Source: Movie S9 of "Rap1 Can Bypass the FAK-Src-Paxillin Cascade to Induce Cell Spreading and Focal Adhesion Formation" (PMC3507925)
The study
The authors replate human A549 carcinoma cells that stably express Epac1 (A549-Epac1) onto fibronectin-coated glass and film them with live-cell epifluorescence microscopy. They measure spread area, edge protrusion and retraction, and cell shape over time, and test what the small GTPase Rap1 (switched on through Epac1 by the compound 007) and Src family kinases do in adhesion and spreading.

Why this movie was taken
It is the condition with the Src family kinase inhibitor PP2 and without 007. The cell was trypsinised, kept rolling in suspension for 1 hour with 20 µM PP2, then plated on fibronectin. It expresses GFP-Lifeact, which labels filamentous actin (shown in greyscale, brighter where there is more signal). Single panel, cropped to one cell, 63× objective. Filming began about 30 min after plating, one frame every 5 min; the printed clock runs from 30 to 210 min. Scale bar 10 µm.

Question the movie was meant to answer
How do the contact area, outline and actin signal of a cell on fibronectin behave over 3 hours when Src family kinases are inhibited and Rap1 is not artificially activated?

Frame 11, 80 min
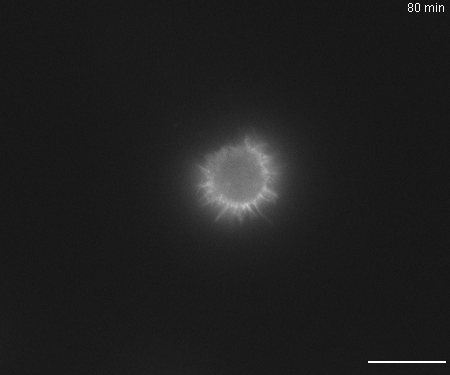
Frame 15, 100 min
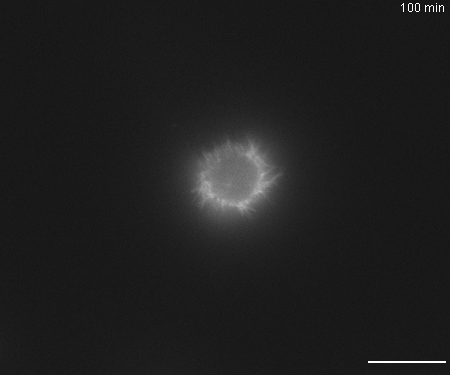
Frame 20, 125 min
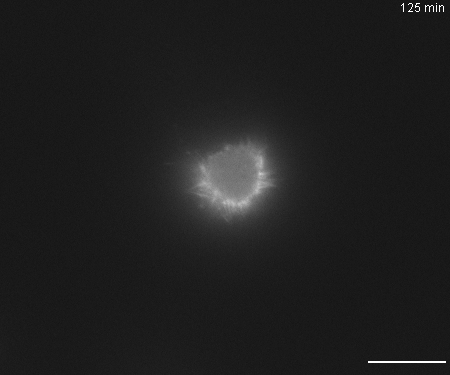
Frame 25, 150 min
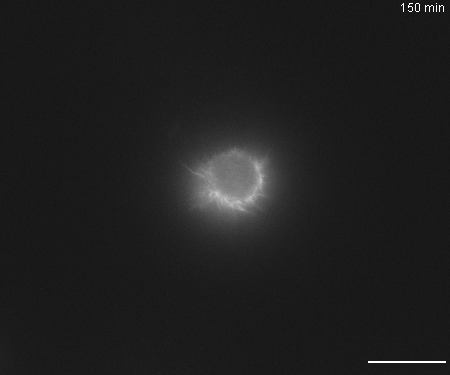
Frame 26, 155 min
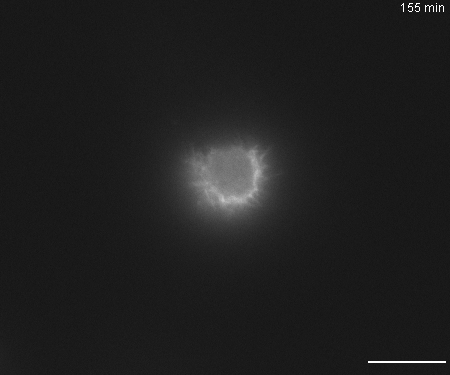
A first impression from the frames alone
A non-spreading cell settles into a lasting three-zone actin asymmetry. Frames: the ring is nearly uniform at 30-55 min. The upper rim then thins, from about 105 min is no brighter than the cell's middle, and does not rebuild. The right and lower-right rim stays a bright, fairly smooth arc, while the left flank carries splayed bundles and hazy fans. This pattern outlasts individual spikes, which mostly turn over within 5-10 min. Established knowledge: cells can break symmetry through uneven cortical contractility or adhesion. Inference: the cell may polarise its cortex even though it neither spreads nor migrates, so symmetry breaking may need less adhesion signalling than spreading does. Uneven fibronectin, or a tilted cell with one side out of focus, could also produce it.

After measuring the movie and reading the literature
Rounded cell loses edge actin beside faint object
One drug-treated cancer cell that cannot spread keeps a lasting gap in its ring of edge actin, but the gap faces a very faint object, perhaps a neighbouring cell, so the movie does not show that the cell broke symmetry on its own.

The deciding tests (z-stacks, a membrane dye, many isolated PP2 cells) are not available, so the cause stays open.

The asymmetry itself is real in this one Src-inhibited cell. The ring of filamentous actin loses its upper part while the right and lower-right part stays bright. Relative to the cell's middle, the top rim falls from 1.11 to 0.93 by frames 13-16 and to 0.85 at the end; the right rim stays mostly near 1.2. The dim sector hardly moves: late profiles 80 minutes apart correlate at 0.67, and random rotation never gives as strong a mean pattern. Two parts of the first description need correction. The ring is not uniform at the start; a weaker bias with a similar axis is already there. And the third zone, on the left, is mostly a softer, hazier edge, which suggests that the cell body overhangs there.

The top edge is not simply out of focus. Blurring early frames enough to dim it this much would erase edge sharpness and fine spikes, and those survive. The flanking upper-left and upper-right edges did soften, so focus or slope may contribute there.

Outside the cell, stretched contrast shows a very dim object about 12 µm wide at the upper left, possibly a low-expressing cell. The gap between them fills with faint signal at about frames 12-19, in the period when the top rim fades. In Movie S11, where PP2 rounded up spread cells, 2 of 6 tracked cells developed a lasting asymmetry. Both abut a dim neighbour and are dimmer on that side. The other four show no lasting axis, although the same measure detects Movie S9 reduced to that resolution.

I therefore lean, at about even odds, towards contact or crowding by a neighbour, with leaning of the cell body as the main rival. Several measurements go against it. No excess signal is seen right at the top edge; in the last frames the gap signal drops while the rim is dimmest; the largest excess is on the left, where the rim dims less; and the earliest bias precedes the filling. The link was also found after the fact.

The paper reports only that PP2 cells fail to spread; Fig 3B shows the lopsided ring at 180 minutes without comment. Adhesion-independent cortical polarity is known in other systems. What remains is one described cell, and a caution: a 'single-cell' crop can hide a faint neighbour.

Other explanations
(a) Cell lean or changed wall slope (3D geometry), about 23% as main cause. For: left haze rises and left sharpness falls; upper-left and upper-right sharpness also fall. Against: the top edge stays sharp and textured (blur control). Needs z-stacks; not available. (b) Cell-intrinsic symmetry breaking, about 13%. For: 1 of 1 cell here, long persistence, growing amplitude, top not explained by defocus, bias present before the gap fills. Against: 4 of 6 PP2-rounded S11 cells show no lasting axis although the measure detects downsampled S9; something lies on the dim side here. S11 cells were spread first and imaged at 20x, so they are not an exact match. (c) Uneven fibronectin or debris, about 10%. A bright dot at upper left, reached by a thin fibre in frames 2-4, shows something is there; otherwise untestable. (d) Illumination, bleaching, saturation, repeated frames: below 2%.

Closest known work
Nearest opened: PMC4328143 (passages): zebrafish progenitor cells polarise cortical actomyosin in suspension through contractility fluctuations. Same: cortical asymmetry without adhesion. Different: LPA or confinement trigger, bleb front, fast motility. PMC3507925 (source, opened): same condition, spreading only; asymmetry visible in Fig 3B but not described. PMC3996625 (opened, passages): reconstituted cortices form polar actin caps spontaneously; cell-free. PMC7912711 (opened, passages): Src-deficient fibroblasts and polarity during elongation; no rim measurement in rounded cells found. PMC6481720 (abstract only): actin and junction proteins at contacts of suspended doublets under shear. Reduced cortical actin at cell-cell contacts is recalled from memory; one search gave no direct paper, so it is a lead. Left as new: only a description of one PP2-treated A549 cell with a lasting dim rim facing a faint object.

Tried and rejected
Top-sector defocus: rejected by blur control, not run for the other sectors. Bleaching, saturation, repeated frames: rejected. Retraction alone: unlikely, since the right edge recedes yet stays bright. The a check edge-gradient map was discarded: a sign error made it measure inward rise; a check replaces it. A check halo bands replaced by outline-based residuals. The S11 part of a check stopped with an error; rerun in a check. The upper-left dot is roughly still only in frames 3-23, then shifts. S1 and S2 spread cells were not informative controls: S1 has late polarised bundles, S2 stays low.

